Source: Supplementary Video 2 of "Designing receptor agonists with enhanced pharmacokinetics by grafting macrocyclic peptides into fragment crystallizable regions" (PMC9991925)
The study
The authors insert macrocyclic peptides that bind the receptor tyrosine kinase Met into surface loops of the Fc region of a human antibody, and test how the resulting proteins act on Met. One part examines single purified molecules by high-speed atomic force microscopy (HS-AFM).

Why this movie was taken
It is a control, showing the Met ectodomain fragment (MetECD) without the Fc protein, for comparison with movies of the Fc protein alone and of the two together. No cells are present. MetECD contains a Sema domain, a PSI domain and four IPT domains. HS-AFM was run in tapping mode at room temperature in buffer (50 mM Tris-HCl pH 7.4, 100 mM NaCl) on silane-treated mica. There is no fluorescent label: colour is height, from black (low) to white (high). Single panel; printed clock 0.0 to 15.5 s; frame interval not stated. Scale bar 20 nm.

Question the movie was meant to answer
What shape does a single MetECD molecule have on the surface, and does that shape change over time?

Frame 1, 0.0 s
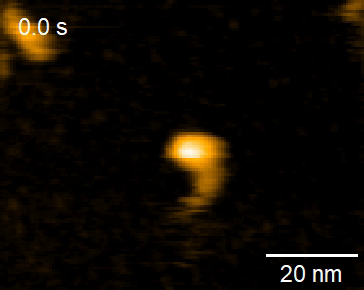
Met is the receptor for hepatocyte growth factor. Its extracellular part has a large Sema domain, known from crystal structures to be a seven-bladed β-propeller, then a small cysteine-rich PSI domain and four immunoglobulin-like IPT domains that form a stalk leading to the membrane. In cells, ligand binding brings two receptors together so their kinases can activate each other. Here there is only the soluble ectodomain, with no membrane, kinase, ligand or Fc protein, so any motion should come from thermal flexing, contact with the mica or pushing by the tapping tip. The movie tests how one receptor fragment behaves before a binder is added.

At the start, the central molecule lies as a compact head with a bent, lower tail. The head, about 14 nm across including broadening by the tip, is the tallest part and is most likely Sema, perhaps with PSI; the tail is probably the IPT stalk. The tail curves away from the head, then breaks into faint horizontal streaks at its far end. This suggests that the distal IPT domains are loosely held and move between successive scan lines, although intermittent tip contact could also produce streaks. Individual IPT domains are not resolved. Other material at the field edges, perhaps more MetECD, does not touch this molecule, which appears to be a single copy.

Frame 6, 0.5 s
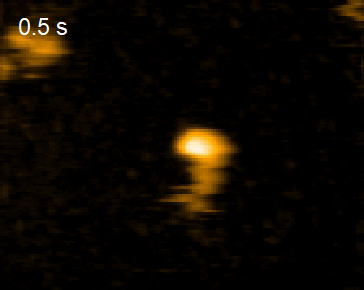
The ectodomain keeps its head-and-stalk form while the stalk flexes, as expected for a rigid Sema propeller carrying a chain of small domains. The head keeps its compact shape and remains the tallest part, so there is no sign of unfolding. It sits only 1 to 2 nm from its earlier place, which could be slight sliding on the mica or scan drift.

The stalk changes more. Its earlier hook is less pronounced, and it now descends more directly from the head. Near its far end, a few scan lines show it reaching several nanometres to one side, while adjacent lines show it back near the stalk axis. The distal IPT domains are therefore probably swinging faster than a full image is scanned, though tip pushing could contribute. The proximal stalk is less streaked, perhaps because its link to the head restrains it. With no Fc protein present, this mobility does not require a binder. Which linkers bend cannot be resolved here.

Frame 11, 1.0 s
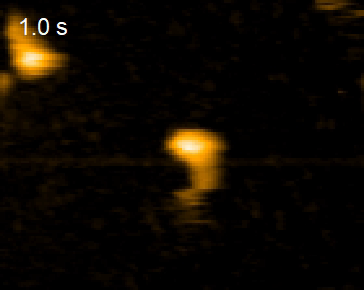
The ectodomain still flexes mainly in its outer stalk, while the Sema head stays compact and tall. The head sits about 2 nm to one side of its last position, but the upper stalk has moved less, so the stalk now leaves from nearer one edge of the head. This hints at slight pivoting where the head meets the stalk, though the difference is close to the frame-to-frame jitter. The upper stalk is smooth, then breaks abruptly into faint, sideways-displaced lines, so the distal IPT domains probably moved, or were pushed by the tip, while being scanned.

The neighbour at the field edge changes more. It was low and streaked, and is now a compact body with a peak about as tall as the Sema head and an arm leading away. It is plausibly a second MetECD that has rolled or settled on the mica, although the field edge cuts off part of it. It remains apart from the central molecule, so there is no sign of the two pairing.

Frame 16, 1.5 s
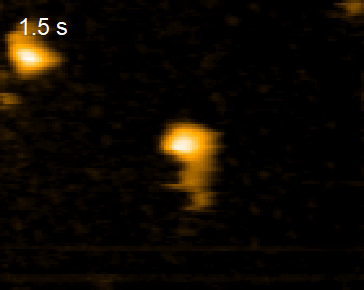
The outer stalk has swung back beneath the upper stalk and briefly paused there, so the distal IPT domains seem to alternate between fast motion and short rests on the mica. Where there were only faint lines displaced to one side, there is now a small, low lump about 5 nm wide that keeps its place over several successive scan lines. It may be one or two IPT domains, but the image cannot identify them. A sharp sideways streak just above it suggests that the stalk moved, or was nudged by the tip, as that level was scanned. Only faint traces lie beyond the lump, so the far end is still poorly held.

The Sema head remains compact, slightly rounder and tallest. It and the upper stalk have moved 1 to 2 nm the same way, which gives no further support for pivoting at their junction; the neighbour's smaller shift in that direction suggests drift contributes. The neighbour keeps its compact form, consistent with having settled, and remains separate.

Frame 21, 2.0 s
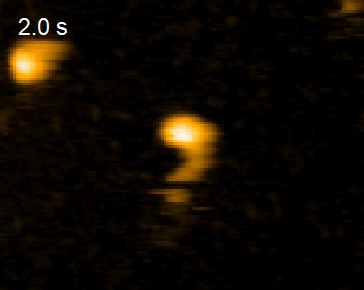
The ectodomain bends again in mid-stalk, so its flexibility is not limited to the loose distal end. The stalk leaves the same edge of the Sema head, then curves back beneath it, where it ran nearly straight half a second ago. This bend is smooth over many scan lines, so it is probably a briefly held shape, with one or more IPT linkers flexed. A hook was also present at the start, so the stalk appears to bend, straighten and bend again.

The low outer lump lies about 6 nm to the side of its last position, separated from the stalk by a few empty lines. The distal domains probably moved or lost tip contact there, rather than detaching. A faint line on the opposite side fits continued swinging.

The Sema head stays compact but shifts 2 to 3 nm away from the stalk's end. The neighbour's peak shifts the other way while its arm changes angle, so shared drift alone cannot explain both movements.

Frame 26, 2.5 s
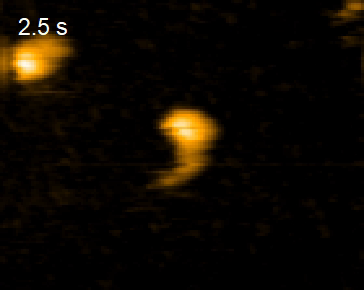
The stalk keeps the bend it had half a second ago and deepens it, so this curved shape lasts longer than one image, unlike the faster swinging of the tip. The outer stalk now sweeps to the same side as one continuous curve, where before it broke off above a separate low lump. The lump's absence as a separate body fits the earlier view that it was part of this chain rather than a detached piece. More of the IPT chain was probably resting on the mica during the scan, although faint lines beyond the curve suggest its very end is still mobile or poorly tracked.

The Sema head shows a sharp step partway down, with its lower half offset by about 1 to 2 nm. The head probably slid or rocked while being scanned, perhaps nudged by the tip; nothing suggests the propeller split or unfolded. The neighbour keeps its compact body and arm and remains separate.

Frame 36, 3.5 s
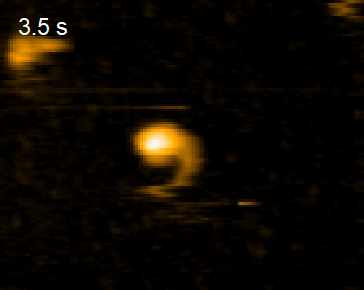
The Sema head swings sideways relative to its stalk, giving the ectodomain a more open, C-shaped form and the clearest evidence yet for bending at or near the head-stalk junction. For the first half-second the head stays almost in place while the outer bend relaxes slightly. It then moves roughly 6 to 7 nm sideways and a few nanometres toward the stalk's end, whereas the middle and outer stalk shift much less. The stalk now arcs from the head's far shoulder, leaving a gap beneath the head.

The IPT stalk was probably held by the mica while the head slid or rolled, perhaps nudged by the tip. The head remains compact and tall, so nothing suggests unfolding. Broken lines beyond the curve show that the distal end is still poorly held.

The neighbour loses its tall peak and shifts differently, so drift alone cannot explain the swing; my earlier view that the neighbour had settled looks wrong.

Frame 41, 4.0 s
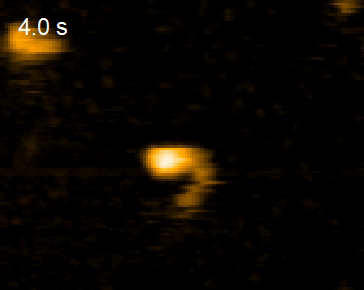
The ectodomain now slides across the mica almost as one piece, so the surface holds it only weakly. The Sema head and upper stalk travel about 4 to 5 nm in nearly the same direction, keeping the open bend at their junction that formed in the preceding interval. That bent shape therefore survives a move of the molecule. The neighbour shifts differently and the material at the opposite corner barely moves, so drift does not explain this. The mica hold on the stalk that I inferred at 3.5 s was at best temporary.

The outer stalk moves farther sideways, and its thin inward sweep is replaced by a broader, shorter segment resting beneath the bend. A sharp streak at mid-stalk suggests that the IPT chain shifted, or was nudged by the tip, during the scan; faint lines beyond show the end is still loose.

The head looks flattened, with an abrupt straight edge. It probably moved while being scanned; its peak stays tall, so nothing suggests the propeller deformed.

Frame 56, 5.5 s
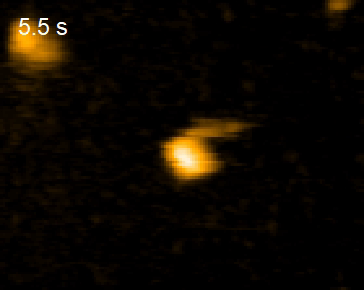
The ectodomain appears to turn over most of a right angle on the mica, carrying its stalk to the opposite side of the Sema head. For about a second the head stays nearly in place and the stalk remains beneath it, while the distal end keeps flickering. A notch then crosses the head, probably because it rocked or was nudged during the scan. Within the next half-second the stalk is gone from below the head and a low arm projects from its other side, bending away again.

Because the exit point and the bend direction turn together, whole-molecule rotation with the bend roughly preserved fits well; a large swing about the head-stalk junction is also possible. The abrupt step between arm and head suggests movement during the scan, perhaps with tip pushing. The head shifts about 4 to 5 nm and now looks elongated, with a lower shoulder that may be PSI, proximal stalk or another face of Sema. Its peak stays tall, so unfolding is not indicated.

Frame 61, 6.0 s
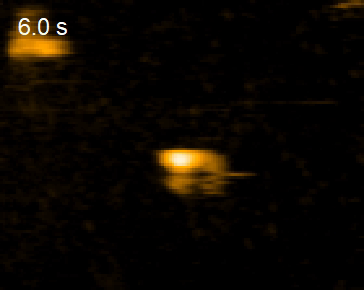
The ectodomain is probably caught in the middle of a turn, so the pose at 5.5 s was short-lived and the folded look here may not be a settled shape. The arm is gone from the far side of the Sema head, and on that side the head is cut by an abrupt straight edge. The head spans only about 5 nm across the scan lines, against 8 to 9 nm half a second ago, yet is no narrower along them. Its peak stays tall and within about 2 nm of its place, so the head probably moved partway through the scan, perhaps with tip pushing, rather than changing shape.

A low arc now leaves the end of the head where the stalk lay before the turn, and curls down around a small gap, so the turn seems to have reversed at least in part. The arc is probably the IPT chain, either bent tightly back or, as its streaked lines suggest, still moving between lines. A second low patch directly beneath the head could be the curled stalk end or part of the head recorded after it shifted. A swing at the head-stalk junction and a whole-molecule rotation cannot be told apart in such an image. The neighbour is similarly cut by straight edges, so it too is weakly held.

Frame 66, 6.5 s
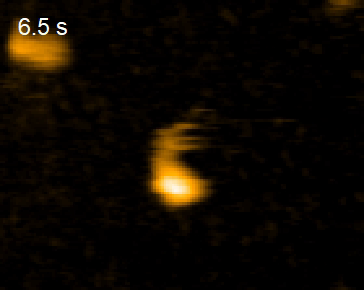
The ectodomain reopens into an extended C shape, with the IPT stalk now on the opposite side of the Sema head from the low, folded material seen half a second ago. The head moves about 7 nm one way while the stalk appears on the other side, so the molecule probably turned about a point between them, rather than the stalk simply swinging around a fixed head. The neighbour shifts only about 1 nm, which rules out drift as the main cause; tip pushing remains possible.

The stalk leaves one shoulder of the head and stays nearly straight until it lies about 10 to 11 nm from the head's peak, then curls to one side, reaching about 14 nm in all. Its outer edge is fairly continuous, but its inner side breaks into repeated sideways streaks, so the distal IPT domains are probably flicking there between scan lines while the proximal stalk rests on the mica. The head is again rounded, tall and of full size, supporting an intact propeller. This large move supports reading the image at 6.0 s as a molecule caught turning mid-scan rather than one tightly folded.

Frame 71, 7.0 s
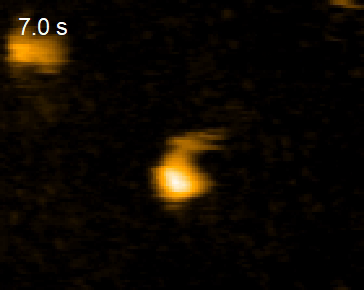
The ectodomain keeps the C-shaped pose it took up half a second ago, so this form survives at least one more image, unlike the poses at 5.5 and 6.0 s. Within it, the IPT stalk leans about 3 nm toward the open side of the C, while the Sema head's peak moves only about 1 to 2 nm. The stalk now leaves nearer the middle of the head, then bends sharply into an outer arm. That arm has fewer separate streaks than before but still ends raggedly, so the distal IPT domains were probably resting on the mica for more of the scan without being fixed.

The head's high ridge turns slightly in the same sense as the stalk, which fits a small rotation of the whole molecule as well as bending near the junction. The abrupt step at the head's shoulder and the thin, low strip beyond its far edge suggest it rocked or slid mid-scan, perhaps nudged by the tip, so the two cannot be separated. The head stays tall and compact.

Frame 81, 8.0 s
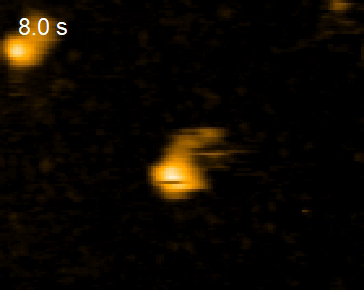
The ectodomain holds its C-shaped pose, now seen in every image from 6.5 to 8.0 s, while its outer stalk rests and then becomes mobile again. Half a second in, the outer arm is smooth and continuous with a blunt end, so the distal IPT domains were probably lying on the mica through most of that scan. By 8.0 s the arm is uneven again, and thin lines reach more than 10 nm out from mid-stalk across the open side of the C. This supports the idea that the chain alternates between brief rests and fast swings, though tip pushing could add to the streaks.

The Sema head stays tall, with its peak only about 2 nm nearer the stalk. The thin dark cut across it spans only a scan line or two, so it probably marks a brief hop or tip-tracking error, not a split propeller.

The neighbour regains a tall, compact peak with a lower arm after appearing broad and low. Its earlier flattening was therefore reversible, probably rocking or rolling on the mica, and it remains separate.

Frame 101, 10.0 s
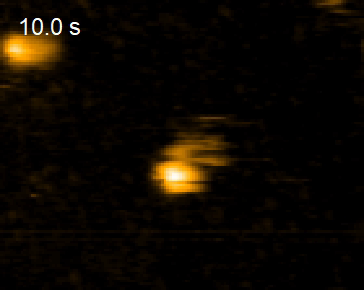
The ectodomain keeps its C-shaped pose until 9.5 s, about three seconds in all, and then its stalk becomes mobile along almost its whole length. The Sema head's peak stays within about 2 nm while the outer IPT chain repeatedly changes: briefly short and close, then ragged with a strip beyond the bend, then a thin, smooth hook. With the head nearly stationary, these changes fit stalk flexing better than whole-molecule turning.

By 10.0 s, streaks begin almost at the head and a low band lies alongside it, on the open side of the C. The IPT chain is probably flexing near its base, perhaps folding back toward Sema, though tip pushing could contribute. The proximal stalk is therefore less steadily held than I suggested at 0.5 s.

The cut across the head at 8.0 s was gone by the next image, supporting a momentary hop; the new step and flattened edge probably also reflect mid-scan movement, since the peak stays tall. The neighbour's arm also changes shape, but the two remain apart.

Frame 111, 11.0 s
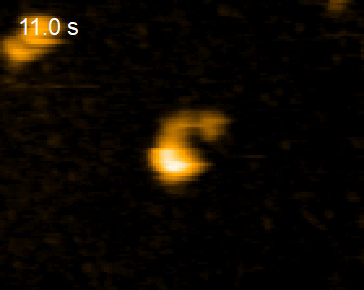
The ectodomain's stalk settles back onto the mica and then rebends, so the near-complete mobility at 10.0 s was brief and any fold-back toward Sema did not last. Within half a second the IPT chain becomes one smooth arm, running obliquely from the head to a rounded end that is thicker and clearly taller than the mid-stalk, about 12 nm from the head's peak. This end may be one or two distal IPT domains, or the chain folded on itself; single domains are not resolved.

By 11.0 s the base of the stalk stands more upright from the head, and the outer part turns sharply across and hooks back, restoring the C shape with a clear gap beneath. The rounded end is still present but less tall, at about the same distance from the head's peak. The base turns by roughly 40°, whereas the end swings only about 20° around the head, and the head's peak moves only about 3 nm, so flexing at more than one linker fits better than simple rotation.

The Sema head becomes wedge-shaped but stays tall, probably because it tilted or rocked mid-scan, perhaps with tip pushing. The neighbour flattens and then appears split by a low line, consistent with renewed movement; the two remain apart.

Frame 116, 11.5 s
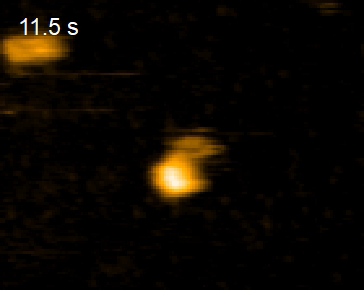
The ectodomain slides a few nanometres across the mica while its IPT stalk folds closer to the Sema head, closing the clear C that had reformed at 11.0 s. The head's peak moves about 4 nm, away from the side where the stalk leaves, and the outer arm follows slightly farther, so the gap between arm and head nearly vanishes. The material at the far corner barely shifts, so drift alone is unlikely to explain this.

The arm, smooth and blunt-ended half a second ago, is now crossed by empty lines, with ragged streaks where the hook had been. The distal IPT domains therefore probably left their brief rest and were moving during the scan, perhaps helped by the tip. Part of the apparent shortening could come from that motion rather than a tight fold.

The head loses its abrupt shoulder and is rounder, which supports mid-scan rocking at 11.0 s rather than a change in the propeller. The neighbour becomes one low, flat body again and remains separate.

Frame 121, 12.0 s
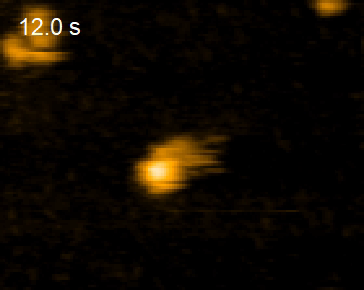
The ectodomain's IPT stalk is now mobile from near its base outward, so the fold inferred at 11.5 s looks more like fast flexing than a settled, compact pose. Low material fans out beside the Sema head and breaks into a comb of streaks, all on the side where the C used to open. Its outer reach stays almost where it was, while the head's peak shifts about 4 nm the other way. The head probably slid or pivoted while the chain swept over much the same patch of mica, though tip pushing could contribute.

The head loses its side shoulder and its peak is slightly lower, which fits a small roll onto another face. It stays compact, with nothing to suggest unfolding.

The neighbour changes from a flat body to a curved one around a low gap, and the corner material becomes a compact lump. Both are evidently mobile too, so the corner is a less reliable drift reference than I assumed. All remain separate.

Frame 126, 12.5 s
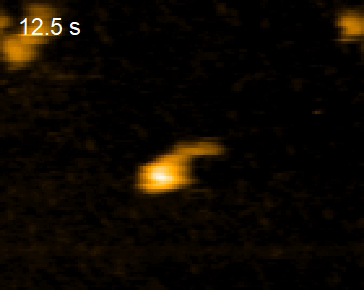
The ectodomain's IPT stalk comes to rest on the mica again within half a second, so its near-complete mobility at 12.0 s was another brief episode, like the one at 10.0 s. The comb of streaks is replaced by one narrow, smooth arm that rises obliquely from the Sema head, bends, and ends bluntly. It lies along one edge of the patch the streaks had covered and reaches almost as far, which supports reading the streaks as this same chain sweeping between scan lines. The remaining bend is probably at a linker within the IPT chain.

The head's peak moves only about 2 nm and looks slightly taller, while its outline is again wedge-shaped with a low side shoulder; it probably rocked back, perhaps with tip pushing. Nothing suggests unfolding.

The neighbour loses its low arm and becomes separate-looking lumps, while the corner material moves about 7 nm, too far for shared drift alone. The molecules remain apart.

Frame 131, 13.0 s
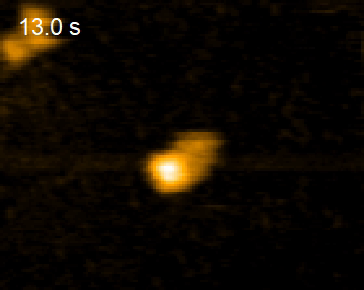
The ectodomain draws into a compact form as its IPT stalk probably folds back against itself and the Sema head. The narrow arm seen half a second ago becomes a short, broad wedge that fills the angle beneath the former bend. Its outer end stays close to where it was, while the head's peak moves about 3 nm, partly toward it, so sliding or pivoting of the head accounts for some of the shortening. The wedge is lower than the head but taller than the arm it replaces, and its outline is nearly continuous, unlike the streaked shapes at 6.0 and 11.5 s. Both features make a briefly held fold, with domains lying closer together, more plausible here. A stalk moving faster than the scan lines could still look broad, although that alone would not be expected to make it taller; single domains are not resolved.

The head loses its side shoulder, becoming round and tall, which supports rocking rather than any change in the propeller. The neighbour's lumps are joined again, so their separation was not lasting, and the corner material has left the field. The central molecule remains alone.

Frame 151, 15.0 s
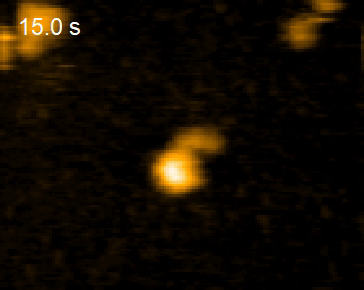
The ectodomain's IPT stalk leaves the compact form proposed at 13.0 s, returns to nearly the same form at 14.0 s, and then comes to rest as a short, curved arm. The compact form therefore looks like a pose that the chain can revisit, rather than one chance image. Half a second after it first appeared, the low material instead spreads around the flank of the Sema head and breaks into streaks. At 14.0 s the filled wedge is back, with a distinct taller lump about 8 nm from the head's peak, which fits distal IPT domains folded inward or stacked, though they are not resolved. The stalk is ragged again at 14.5 s, then smooth and blunt-ended at 15.0 s, when a clear notch separates it from the head.

At 13.0, 14.0 and 15.0 s the highest part of the stalk lies within about 1 nm of the same place on the mica, so the chain probably resettles repeatedly on one patch between mobile spells. Because the head's peak stays within about 2 nm, stalk flexing explains these changes better than whole-molecule sliding.

The head is briefly cut and stepped sideways at 14.5 s, then rounded again, consistent with mid-scan rocking or tip pushing on an intact propeller. Low material, perhaps another MetECD, re-enters at the far corner but remains separate.

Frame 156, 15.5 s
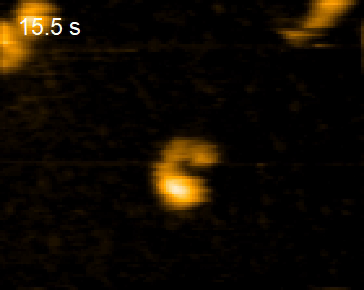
The ectodomain ends the movie back in an open C. Its IPT stalk leaves one shoulder of the Sema head, arches over a clear gap and hooks back toward the head. The head's peak slides about 4 nm away from the arch while the outer stalk follows less far, so head movement and rebending of the stalk both open the gap. The chain is almost free of streaks and probably rested on the mica through most of the scan. Its taller, rounded end resembles the raised end at 10.5 s and the lump at 14.0 s, and may be one or two distal IPT domains or a local fold, still unresolved.

The head is more elongated but stays tall, which fits tilting or mid-scan movement, possibly tip-assisted, rather than unfolding. The neighbours change differently and stay apart.

Over 15.5 s, this single MetECD therefore shows no one fixed shape: a persistent compact head carries a stalk that repeatedly bends, sweeps and returns to a C, without any binder, though the mica and tip may bias those poses.

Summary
Met's soluble ectodomain behaves as a rigid head on a flexible chain. The compact, tall head is most likely the Sema β-propeller, perhaps with PSI; the lower, thinner stalk is probably the four IPT domains. The head stays compact from 0.0 to 15.5 s, with no sign of unfolding, although it tilts and slides on the weakly binding mica. The stalk bends below the head at 0.0 and 2.5 s, and by 3.5 s the head has swung about 6 nm at or near their junction while the mid-stalk barely moved. Between 5.5 and 6.5 s the molecule reorients, apparently turning, partly turning back and turning again, leaving the stalk on the head's opposite side. A C-shaped pose then lasts until about 9.5 s. Mobile spells (clearest at 10.0, 12.0, 13.5 and 14.5 s) alternate with resting arms (10.5–11.0, 12.5 and 15.0 s) and a compact pose seen at 13.0 and again at 14.0 s; an open C returns at 15.5 s. Without ligand or Fc protein, thermal motion probably drives this flexing, with mica contact and tip pushing contributing. Cryo-EM of Met bound to its ligand fits a flexible stalk: IPT3 and IPT4 were unresolved, presumably because of flexibility, and comparison with a crystal structure placed a pivot between PSI and IPT1 [PMC8249616].

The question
A single MetECD is a compact head with a bent stalk, often C-shaped, and its shape changes within half a second. The movie answers both parts clearly at this overall level: compare the curved stalk at 2.5 s, the ragged C at 6.5 s, the compact form at 13.0 s and the smooth open C at 15.5 s. It answers only partly which parts bend. Single IPT domains are unresolved, domain assignments rest on known structures, and motion faster than a scan appears as streaks. One molecule on mica cannot show how common each shape is, or whether Met on a cell moves this way.

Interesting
1. The stalk curves in the same rotational sense, clockwise from head to tip, in all 19 images where a clear curve (40° or more) could be traced, before and after the turn near 6 s; the blurred image at 6.0 s is left out. In-plane turning without flipping would explain this, through one preferred adsorption face or an intrinsic bend. Confidence: high for the pattern in this molecule, low for the cause. Test: score handedness in many molecules on different surfaces.

2. The stalk alternates between rest and mobility, perhaps as distal IPT domains bind and leave the mica. The stronger streaks mostly lie on the side toward which the stalk curls, and change sides when the molecule turns, so a fixed scan-direction artefact is unlikely. In the companion movie of the Fc protein alone, also stepped at 0.5 s, the compact protein has a steadier outline and moves less than half as far between images. Tip pushing is not excluded: gentle HS-AFM scanning can disrupt even streptavidin-biotin binding [PMC7496922]. Confidence: moderate for the alternation, low for the mechanism. Test: measure dwell times while varying tapping force, scan rate and salt, and compare with solution single-molecule FRET.

3. The outer stalk carries a taller, rounded lump at 10.5, 14.0 and 15.5 s, and a fainter one at 11.0 s. It lies about 12 nm from the head's peak at 10.5 and 11.0 s but about 8 nm at 14.0 and 15.5 s. It may be one or two distal IPT domains drawn inward as the chain bends, or a tight fold. Confidence: moderate for the lump, low for its identity. Test: image IPT truncations or a C-terminally tagged MetECD.

